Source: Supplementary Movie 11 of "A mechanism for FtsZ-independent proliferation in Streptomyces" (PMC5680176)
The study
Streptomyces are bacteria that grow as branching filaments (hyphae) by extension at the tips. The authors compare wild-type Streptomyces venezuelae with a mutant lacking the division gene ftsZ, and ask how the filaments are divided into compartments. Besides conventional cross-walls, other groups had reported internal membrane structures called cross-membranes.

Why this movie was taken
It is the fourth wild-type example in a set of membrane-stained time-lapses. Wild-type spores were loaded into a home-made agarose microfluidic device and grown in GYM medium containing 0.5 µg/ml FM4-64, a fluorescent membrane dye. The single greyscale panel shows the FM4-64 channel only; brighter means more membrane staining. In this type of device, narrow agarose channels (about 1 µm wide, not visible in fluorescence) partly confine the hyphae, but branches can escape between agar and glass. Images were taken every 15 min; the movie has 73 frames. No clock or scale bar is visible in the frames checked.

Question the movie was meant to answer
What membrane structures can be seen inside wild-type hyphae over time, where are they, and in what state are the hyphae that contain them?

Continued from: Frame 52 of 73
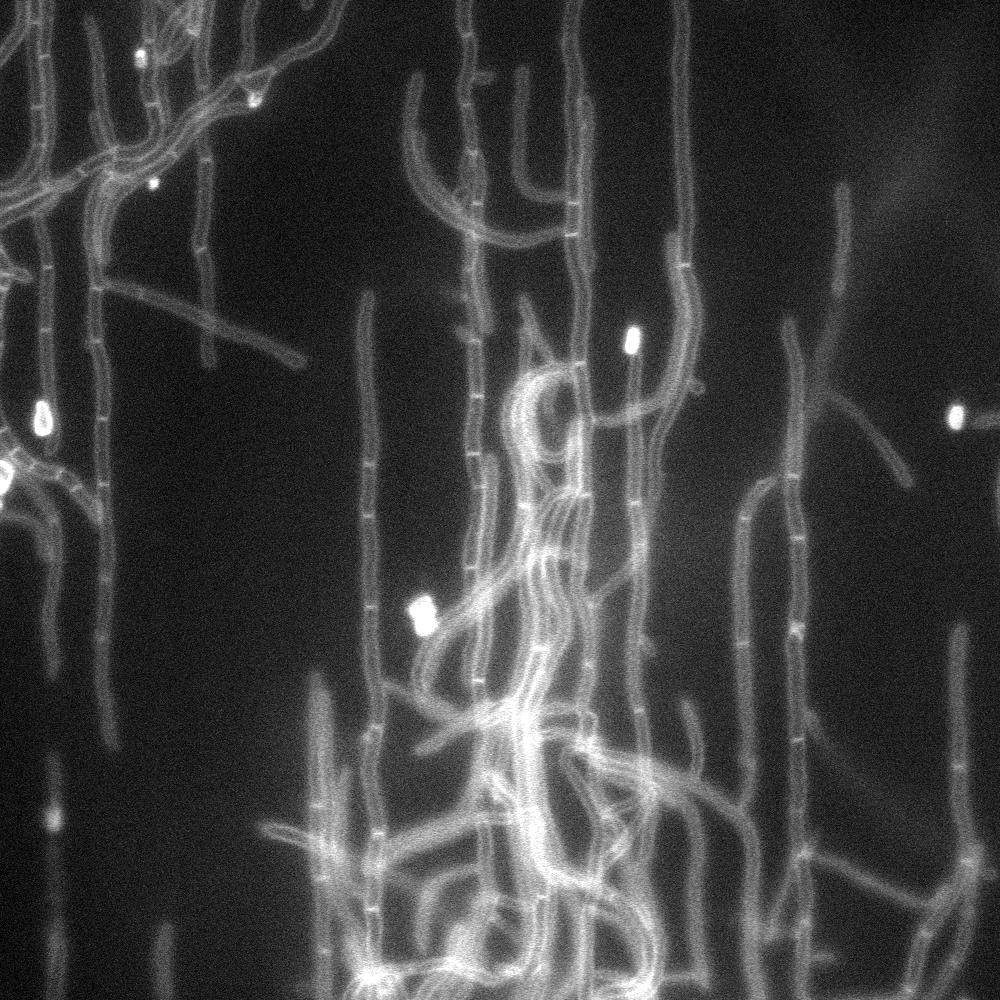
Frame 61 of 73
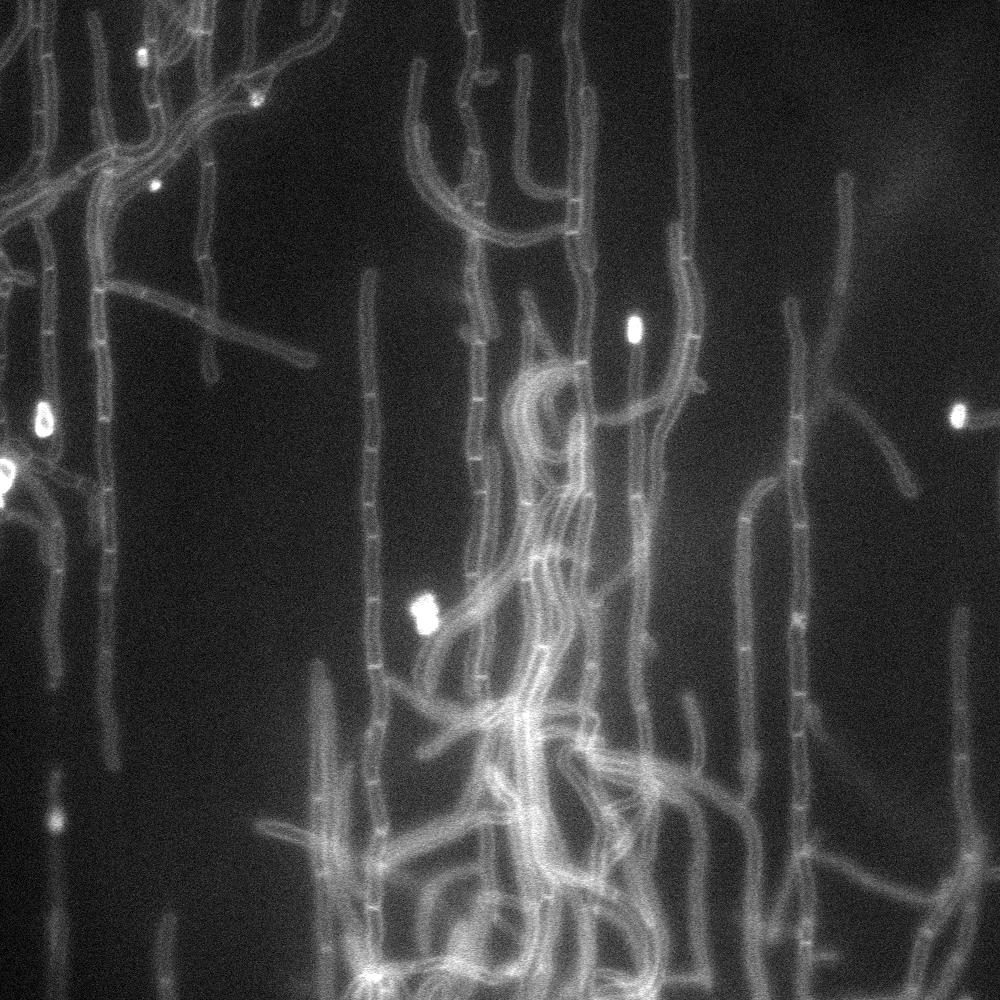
The mycelium is now mainly subdividing, while tip extension is close to stalling. The hypha beside the spore clump gains several persistent bands: one tipward of its older series, others within existing compartments. New bands also appear in the right-hand hypha and in a side branch. These hyphae keep intact outlines, so division continues as growth slows.

In both long hyphae, the older bands shift tipward, accounting for more than half of the tip's small advance. The shift is almost nil in the oldest part and grows toward the tip, so the banded stretch lengthens by about 3%. That fits spread-out stretching or lateral wall growth between bands better than a hypha sliding whole along its channel. The irregular FM4-64 patch moves with its neighbours, consistent with anchorage.

In the upper left hypha, a local injury begins at about 14 h 30 min. Staining jumps in two adjoining compartments; over the next 30 min one of them shortens by about 6%, while the unstained compartment beyond its end band lengthens. This is probably turgor loss on one side of a partition that holds pressure on the other.

At the left margin, a branch beside the heavily stained cells, with bands only about one hyphal width apart, loses most of its outline over about an hour while nearby hyphae stay sharp. It probably lysed, although a local focus change is possible.

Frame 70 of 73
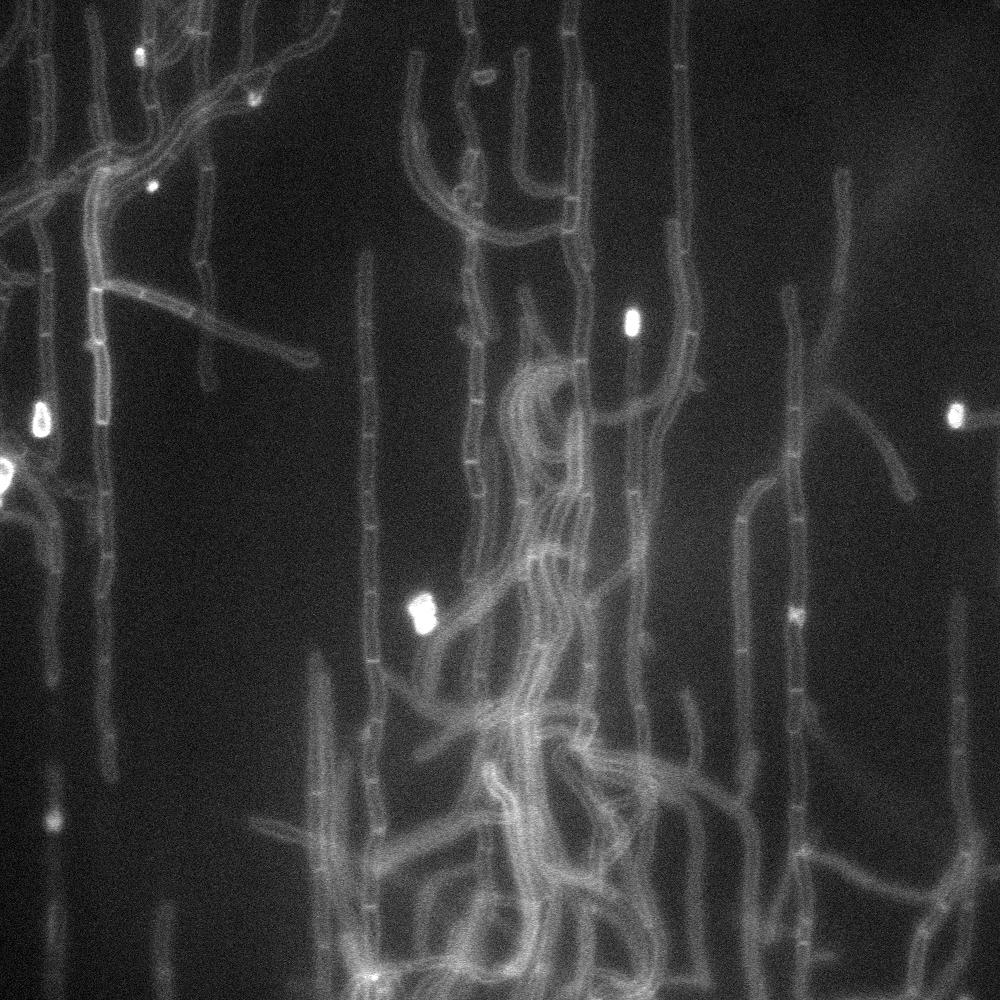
The mycelium is now divided enough for neighbouring compartments of one filament to behave differently. In the upper left hypha, the injured compartments and the base of their side branch keep taking up FM4-64, brightening by roughly half until the rise levels off toward the end of the interval, while the compartment beyond stays flat and staining elsewhere declines, probably through bleaching or dye depletion. The strong staining stops abruptly at a band along the hypha and at another in the branch. This suggests those bands are barriers, and that the envelope between them has become more permeable to dye; the compartments still look intact. A barrier alone does not identify a cross-wall, because in S. coelicolor cross-membranes also lie within a system of dye-impermeable barriers (PMC4990651).

Extension remains slow. In both long hyphae, tipward displacement of bands still increases toward the tip, so the banded filament itself goes on lengthening slightly. A few faint new bands suggest continuing subdivision.

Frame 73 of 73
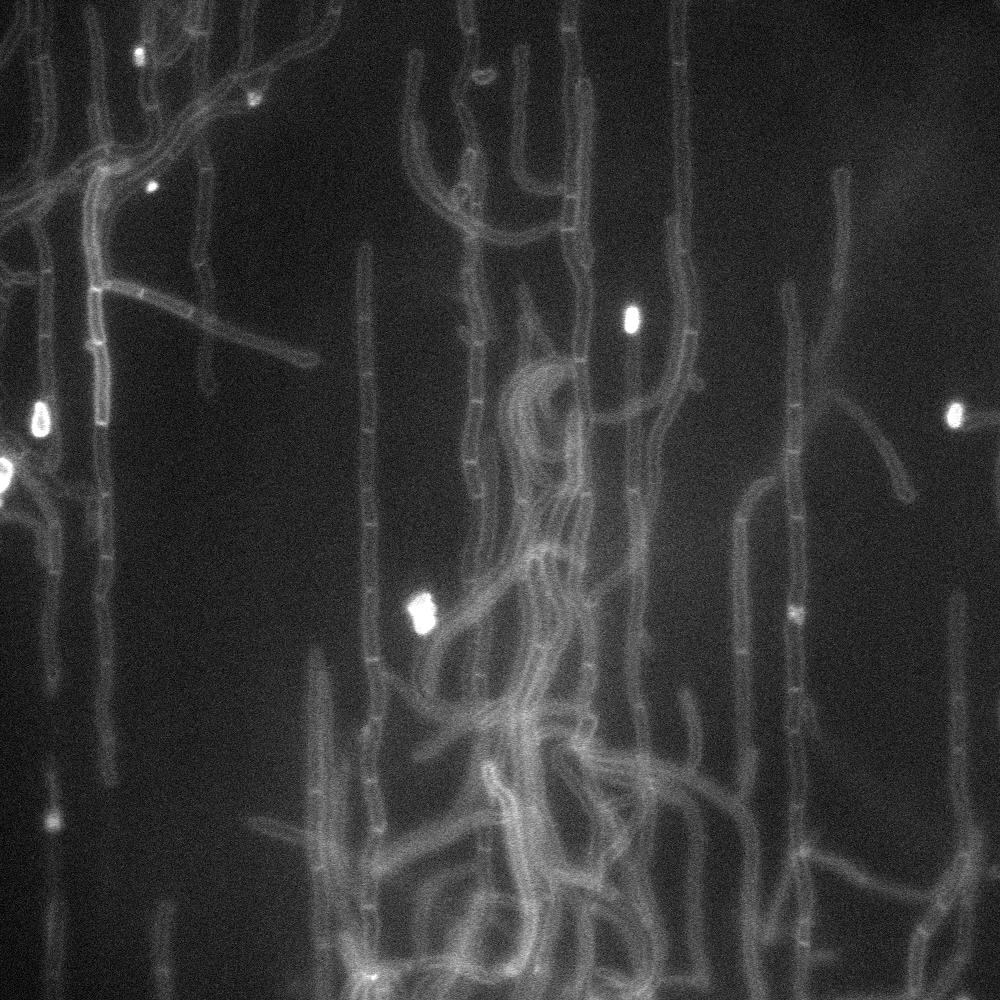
The mycelium is in near standstill, with compartments persisting while the leading tips only creep. Over 45 min the long hypha beside the spore clump advances about half a hyphal width. Its bands hardly move beside the lower branch but shift more toward the tip, and the right-hand hypha shows a weaker gradient. This again fits slight stretching or lateral wall growth between anchored bands; the inert spore clump next to the hypha stays put, which argues against the agar carrying everything along.

The upper left hypha's strongly stained compartments remain intact and still end sharply at the same band, which supports a lasting barrier and argues against rapid lysis. The irregular FM4-64 patch in the right-hand hypha also persists. I see no clear new partition or lysis.

Overall, most persistent bands lie behind the tips of intact hyphae, and some first appeared while those hyphae were growing at full speed, though most formed after tips slowed. That shows bands need neither arrest nor death, and favours cross-walls as normal vegetative partitions, but FM4-64 alone cannot exclude cross-membranes.

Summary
Streptomyces grows by wall synthesis at hyphal tips, multiplies those tips by branching, and partitions the older filament behind them. In this movie one spore swelled by about a fifth within 2 h 15 min and put out two germ tubes at about 3 h. Its tips sped up, probably as more cytoplasm fed them, and a third growth site appeared at 6 h 45 min. FM4-64 marked the first clear transverse band at 8 h 15 min, beside a branch base, and by 10 h 30 min older hyphae carried spaced bands while tips still advanced at nearly full speed. One hypha at the left margin had stopped and drawn back at 7 h 45 min and broke up at 10 h 15 min. From 10 h 45 min three leading tips slowed together, to about a tenth of their pace by 12 h 45 min, as compartments were subdivided again. Nutrient depletion, crowding or light stress could explain this; another wild-type field in the set slows at a similar movie time. Adjoining compartments of one hypha became abnormally stained from 14 h 30 min, and growth was nearly stalled at 18 h.

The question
The movie answers this partly. Wild-type hyphae contain thin, persistent transverse bands, mostly well behind the tips and sometimes beside branch bases; compact foci and one irregular patch also appear. Frames 34–43 show bands in intact hyphae that are still extending; most later bands form after tips slow. Most banded hyphae keep sharp outlines, so bands do not require death or arrest, although one closely banded branch loses its outline and one hypha has a strongly stained stretch. Persistence favours cross-walls, and in a ΔftsZ movie of the same set I saw no comparable thin bands in growing hyphae, which fits FtsZ dependence. Without a wall marker FM4-64 cannot exclude cross-membranes: in S. coelicolor some barriers lack detectable peptidoglycan and form without FtsZ (PMC4990651).

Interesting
1. Older hypha elongates. Between frames 61 and 73, bands in the long hypha beside the bright spore clump move tipward, increasingly so toward the tip, and the banded stretch lengthens by roughly 4%; other long hyphae show the same gradient. The inert clump beside it stays put, so agar deformation is unlikely; lateral wall growth or elastic stretching remain. Confidence is high for the displacement, low for its cause. Fluorescent D-amino acids and osmotic shifts would help separate these.

2. A hypha pushes an inert spore. A hypha reaches the heavily stained spore above the germinated one at frame 44; the spore then tilts and moves more than two hyphal widths by frame 73, fastest in frames 46–48, while the clump stays put. Confidence is high for the contact and movement, moderate for tip growth as the force; finer time-lapse in deformable channels could measure it.

3. A partition may hold turgor. In the hypha at upper left, staining rises between two bands from frame 59; by frame 61 one stained compartment has shortened by about 6% and its unstained neighbour has lengthened. By frame 73 the staining still stops at the same band. This suggests a contained envelope injury and a load-bearing partition. Confidence is high for the staining step, moderate for pressure loss. SYTOX, a membrane-potential dye and cytoplasmic-GFP photobleaching would test it.

